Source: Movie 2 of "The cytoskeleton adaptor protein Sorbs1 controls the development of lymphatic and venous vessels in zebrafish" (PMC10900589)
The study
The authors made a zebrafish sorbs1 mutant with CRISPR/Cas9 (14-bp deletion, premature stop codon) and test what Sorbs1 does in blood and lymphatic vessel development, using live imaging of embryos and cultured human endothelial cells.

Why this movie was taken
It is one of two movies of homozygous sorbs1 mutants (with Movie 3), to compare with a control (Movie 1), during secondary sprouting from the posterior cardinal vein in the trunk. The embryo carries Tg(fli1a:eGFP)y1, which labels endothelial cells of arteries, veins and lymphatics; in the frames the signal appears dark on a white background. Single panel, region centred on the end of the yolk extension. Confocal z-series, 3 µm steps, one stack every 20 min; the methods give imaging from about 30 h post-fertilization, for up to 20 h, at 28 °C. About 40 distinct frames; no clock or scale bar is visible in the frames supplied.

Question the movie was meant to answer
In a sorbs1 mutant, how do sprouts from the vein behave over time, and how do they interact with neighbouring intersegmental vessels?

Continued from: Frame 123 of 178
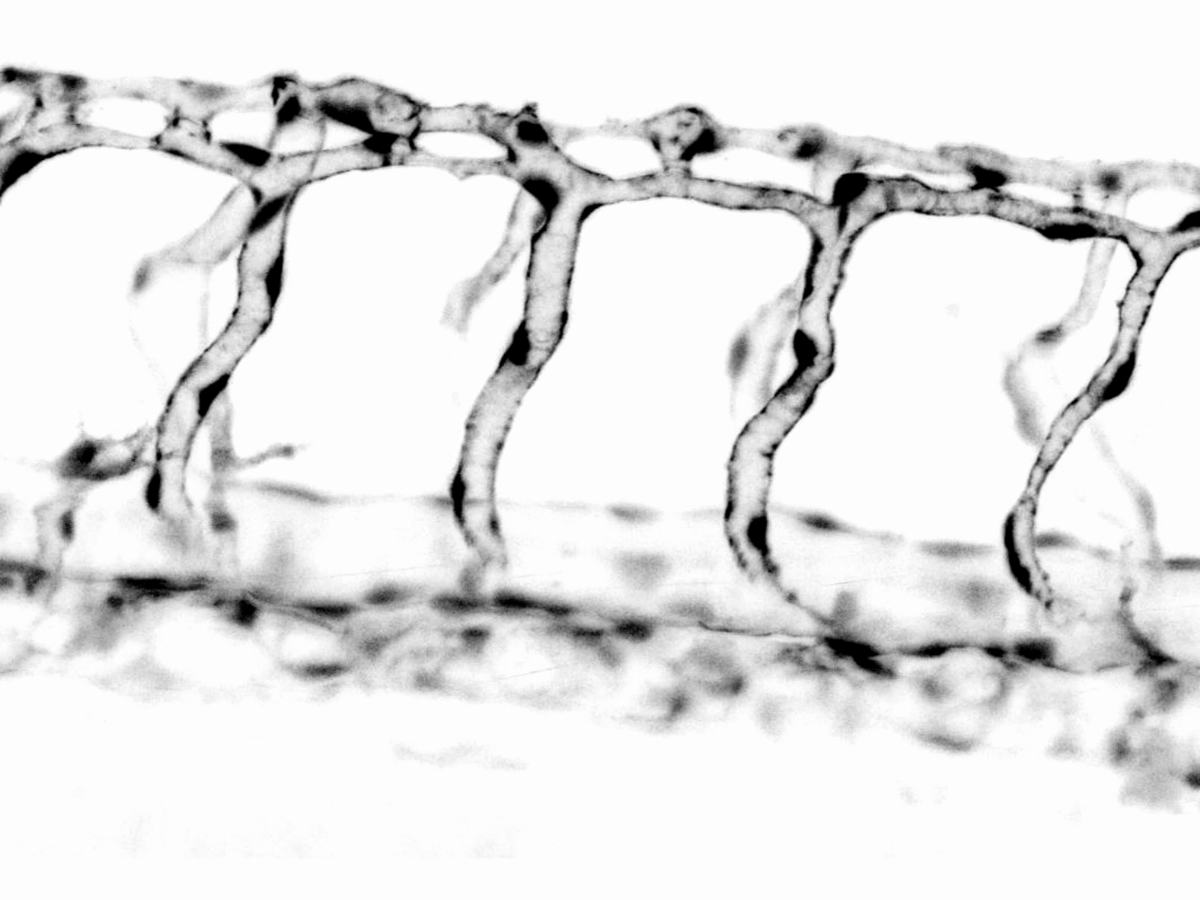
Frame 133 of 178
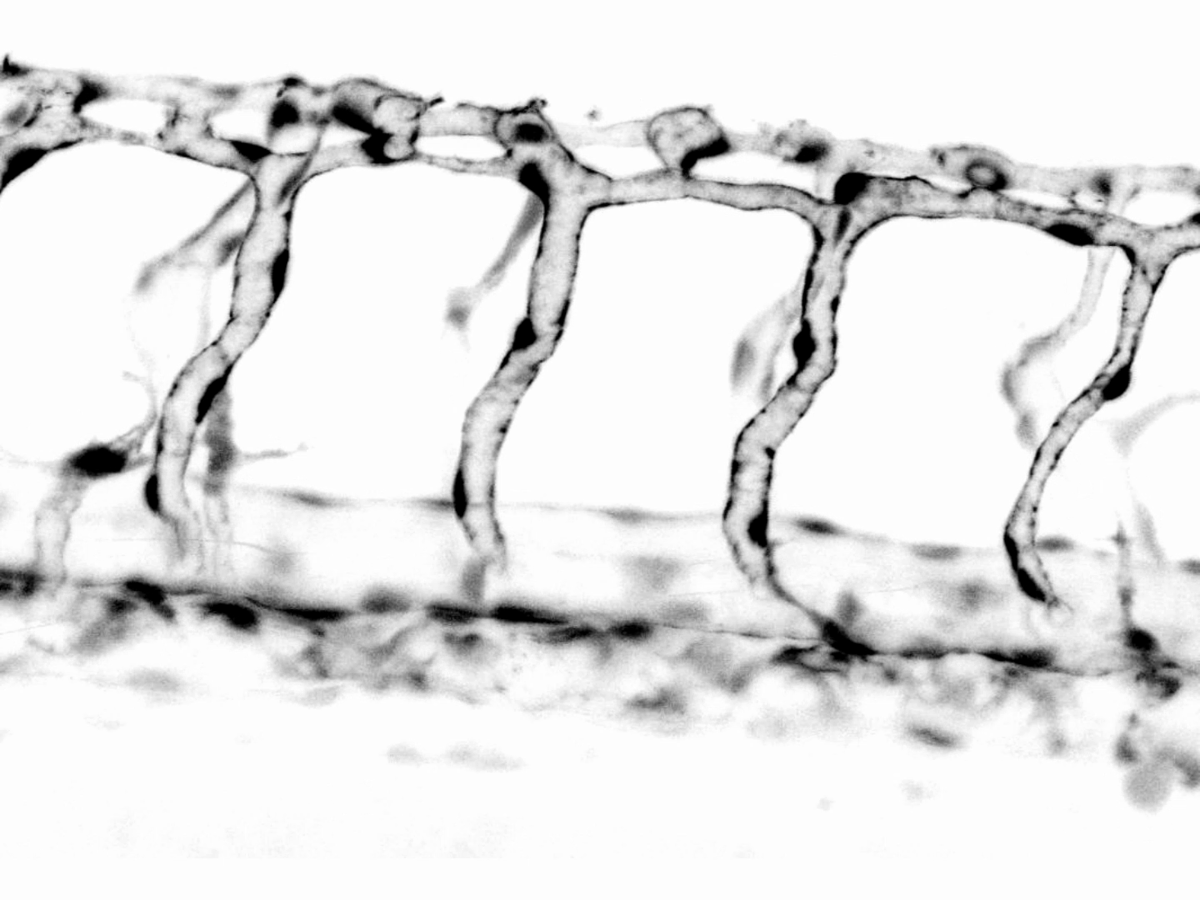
Both venous sprouts beside the first ISV have probably brought their cell bodies, likely with nuclei, up beyond the aortic roof. The first sprout's dense body rose along its stalk and merged with the branch point, while its side filament thinned. The second sprout's stalk body likewise rose and joined the one in the head, which condensed and lost its pale interior; this weakens my early-lumen reading there. Behind both bodies the stalks are now pale between paired walls, so a lumen may be forming from the venous side, although stretched, thin cytoplasm would look similar. The first sprout's upper part also lies along the artery's wall, so both sprouts now touch this ISV.

The second sprout's blunt contact has tapered and new branched filopodia climb beside the artery. I therefore overstated its shift from exploring to connecting.

The third ISV's thread has thickened into a continuous cord running from one wall of its open base to the dense cell at the artery–vein boundary. This favours a third venous sprout attaching to this vessel over a passing filopodium or an old arterial root, with no open channel visible. Behind the fourth ISV, an upright process with a dense base has become sturdier, probably another venous sprout.

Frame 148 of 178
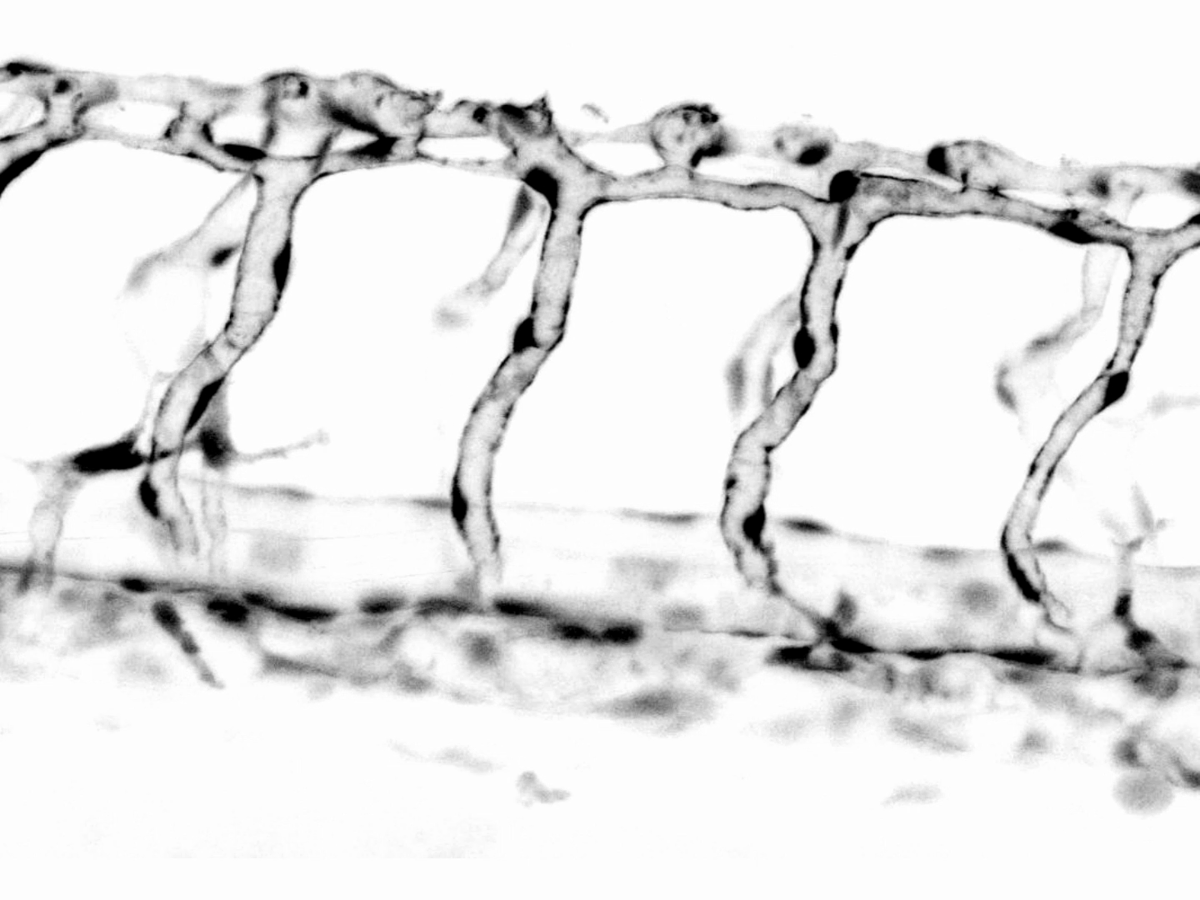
The second venous sprout is committing more of its cells to the first ISV, reversing the tapering contact I last described. Its dense mass, probably containing nuclei, stretched along the aortic roof until it pressed against the artery. A fine process now crosses the ISV toward the first sprout's body, so the two venous sprouts may be linking to each other; depth overlap could mimic this. A slender branch also climbs and bends onto the ISV higher up. Without functional Sorbs1, this sprout can thus move its cell mass to an artery, but no shared lumen is visible and the ISV keeps its aortic base.

The first sprout's body became compact, and a wedge of thin cytoplasm now joins it to the artery's wall, so its contact is broad too. Its side filament shortened and then extended further. Both stalks stay pale and double-walled, which modestly supports lumen formation.

Below the first ISV, a dense cell at the artery–vein boundary bulged ventrally, stretched out with a branched leading end and then separated from the boundary. It could be a blood progenitor, since these leave the aortic floor toward the subaortic space at this age (PMC8049872), or a migrating venous cell.

Behind the fourth ISV, the venous sprout has spread a branched tip near the aortic roof. The third ISV's cord thinned but still reaches its dense cell.

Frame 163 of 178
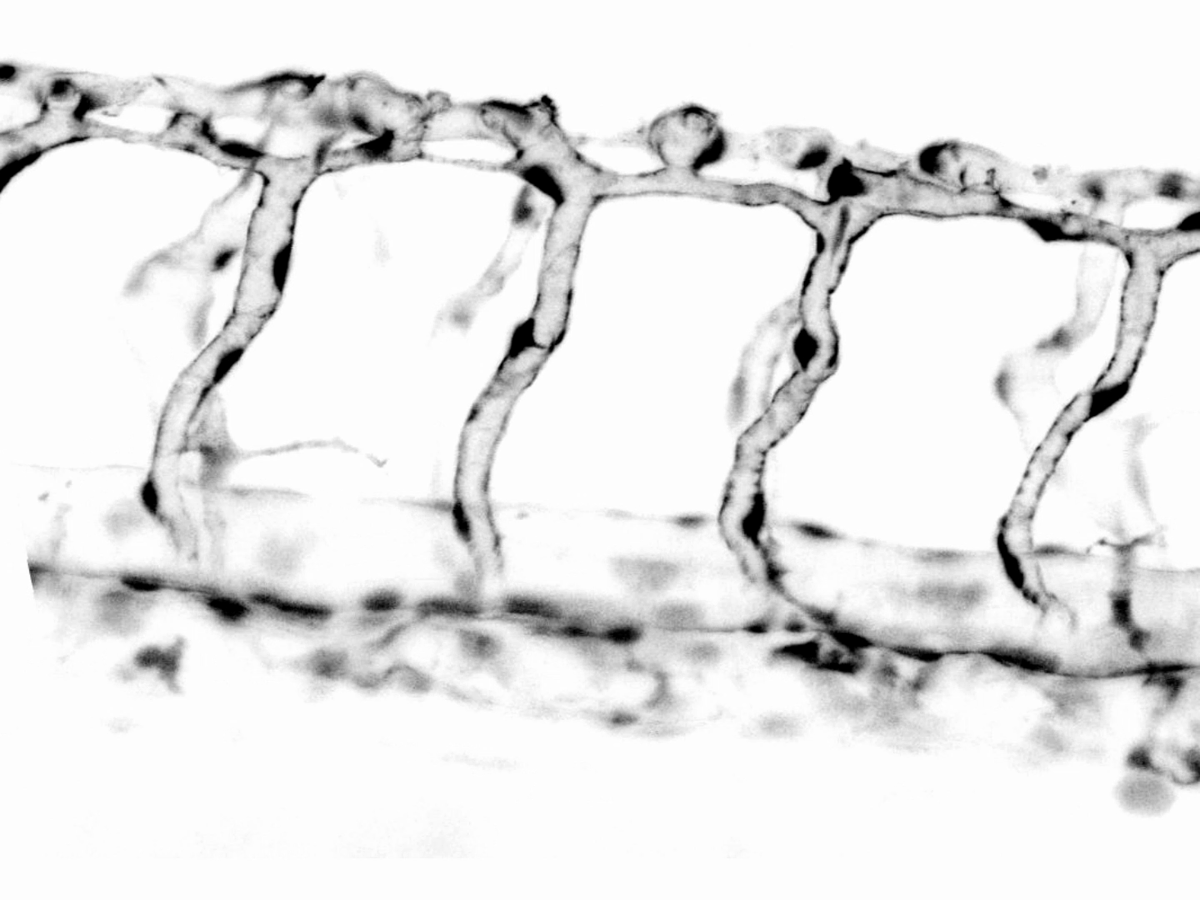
The second venous sprout, whose cells had pressed most firmly against the first ISV, has been lost, probably by death and fragmentation. Its dense mass first split along pale slits into parallel strips, in keeping with more than one cell, then condensed against the artery with the fine bridge toward the first sprout still present. Within one 20-minute step the mass vanished, leaving scattered specks at the aortic roof, a trace of stalk and, on the first sprout's side, a stump of the bridge. Retraction would probably be slower and leave cell mass near the vein. Neighbouring ISVs kept their signal, which argues against a general loss of focus, but the first sprout's body dimmed too, so a local shift in depth is possible. The ISV stayed intact and open to the aorta, so the contact apparently never became a working connection. One lost sprout cannot establish that Sorbs1 is needed for survival; imaging stress could also kill cells.

The first sprout persists, its wedge still on the artery's wall and its side filament longer and bent at the tip. Below, the cell that left the artery–vein boundary moved further ventrally and became a compact, branched body. Behind the fourth ISV, the sprout's branched tip settled along the aortic roof as dense cell mass entered its stalk. The third ISV's basal cord became very thin midway, then recovered, and still reaches the artery–vein boundary.

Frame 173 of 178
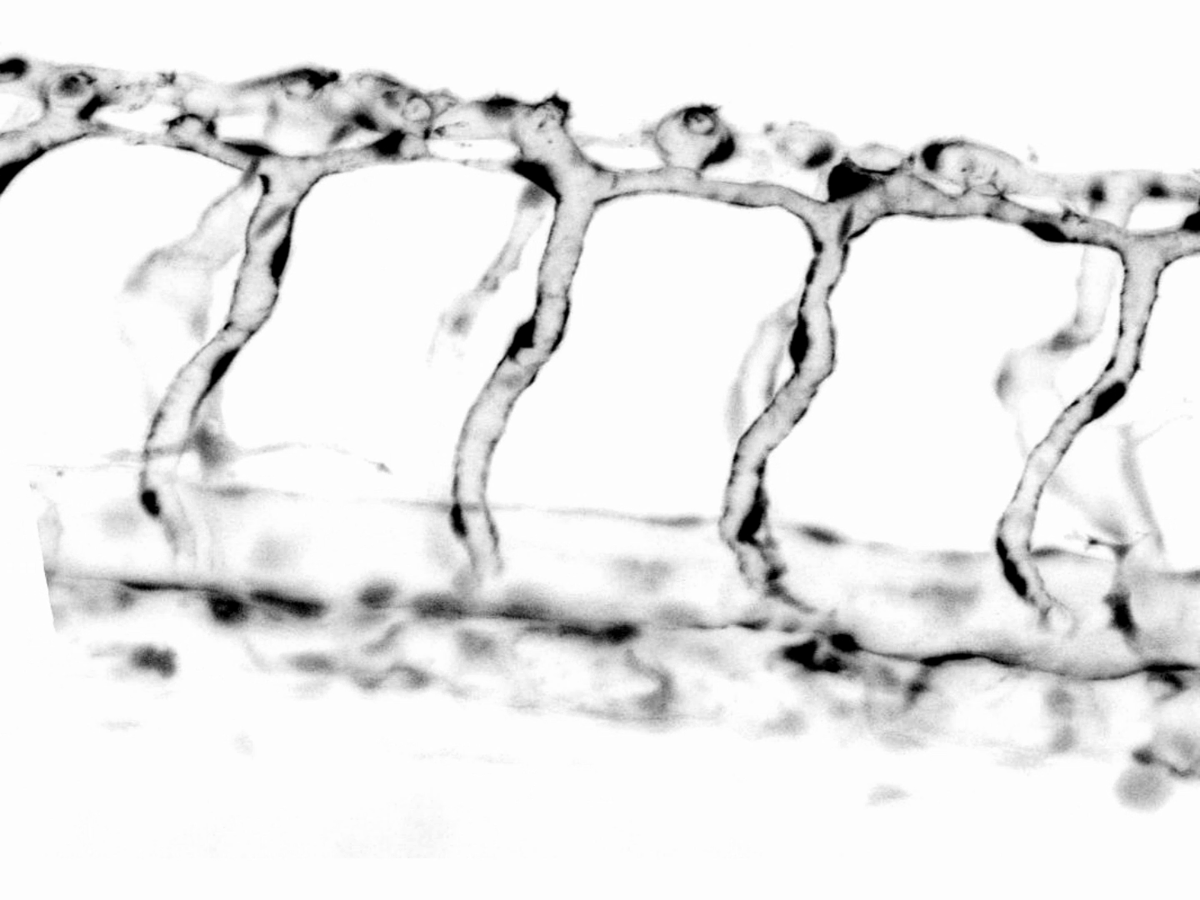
The third ISV's link toward the artery–vein boundary appears to be weakening. The cord was still continuous when cells at its venous end briefly put out ruffled protrusions; the dense boundary cell then rounded up, and the cord now tapers out above it with a gap between them. It may have broken or pulled back, although a strand too thin to resolve could remain, and this link has faded and returned before. The pale base between irregular walls is about as wide as it was earlier, so there is no sign that a lumen is advancing into the cord. A venous sprout that attaches to an ISV without completing a channel would fit this, but only the final stack shows the gap.

Behind the fourth ISV, the venous sprout gathered its dense cell mass into a compact body while the stalk beneath thinned, probably as the cell moved up from the vein. Its tip still spreads filopodia along the aortic roof. A faint strand from the opposite side converges near it, but depth overlap could mimic contact.

At the first ISV, the surviving sprout still rests its wedge on the artery and seems to extend a fine process across it, into the area of the lost sprout. That sprout has not reappeared, which makes brief retraction less likely.

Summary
Venous sprouts normally climb from the posterior cardinal vein, then either remodel arterial ISVs into veins or supply lymphatic precursors, often after a transient open link to an ISV (PMC6737902). The movie holds 35 distinct stacks, about 11.3 h at 20 min each. In this mutant, primary ISVs were already in place at the start. Two sprouts flanked the first ISV, crossing the aorta by about 2 h and alternately touching and releasing it. The second built a firmer link from about 6.7 h (frame 103) and moved its cell bodies there, but disappeared within one step at about 10.7 h (frame 163). The first persisted, resting a broad wedge on the artery above a pale, double-walled stalk. A later sprout climbed behind the fourth ISV. The third ISV's lumen opened from its dorsal end between about 1.3 and 3 h, ended blindly until about 5 h, then regained an open base over the aorta by about 6.3 h (frame 97). A cord then ran from this base to the artery–vein boundary (frames 123–168) but showed a gap in the last stack. No sprout visibly opened a lumen into an ISV, and no parachordal cells were evident at the myoseptum.

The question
In this mutant, sprouts emerge, extend filopodia and find ISVs, but they repeatedly touch and release (frames 17–97), and even lasting contacts gave no visible shared lumen: the second sprout's (frames 97–158) and the first sprout's (about frame 123 to the end). The first ISV kept its aortic base throughout. The third ISV's cord was probably a third venous sprout, since the arterial base was open beside it, but it never visibly became hollow. The control movie contrasts: within about 6.7 h, three of its four ISVs gained venous connections, two clearly hollow, and the sprout at the fourth merged with its ISV. In Movie 3 no comparable sprout rose past the aorta in the frames sampled. The defect here therefore looks like failure to complete or keep connections more than failure to sprout, although two mutants and one control cannot fix its frequency. If imaging began near 30 h post-fertilization, this recording ends near 41 h, before remodelling normally finishes.

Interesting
First, the third ISV's lumen opened downward between endothelial bodies while its base stayed thin (frames 22–47). Pressure from the dorsal vessel could expand a lumen without aortic inflow; I am moderately confident. ISVs in the control were also incompletely open at the start, so this need not be a mutant trait. Junction and membrane reporters, microangiography and temporarily stopping the heart would test this.

Second, the sprout pressing hardest against an ISV vanished within one step, leaving specks (frame 163), while neighbouring ISVs kept their signal. Its cells may have died after failing to connect, but a local shift in depth and imaging stress compete; by then the edge of the imaged area cuts close to its stalk, although its body site stays in view. Confidence is moderate that it was lost and low on why. A caspase reporter or acridine orange, wider and deeper stacks, and equally imaged siblings would separate these.

Third, the paired dorsal vessels developed rounded, ring-like bulges, visible by about frame 103 and more numerous by frame 173. Larger ones form in Movie 3, while the control shows only small knots by a similar elapsed time. They could be small loops, locally ballooned lumens or rounded endothelial cells. A link to Sorbs1 is plausible but rests on two mutant embryos. Junction labelling with blood-flow imaging in mutants, siblings and rescued embryos would help.

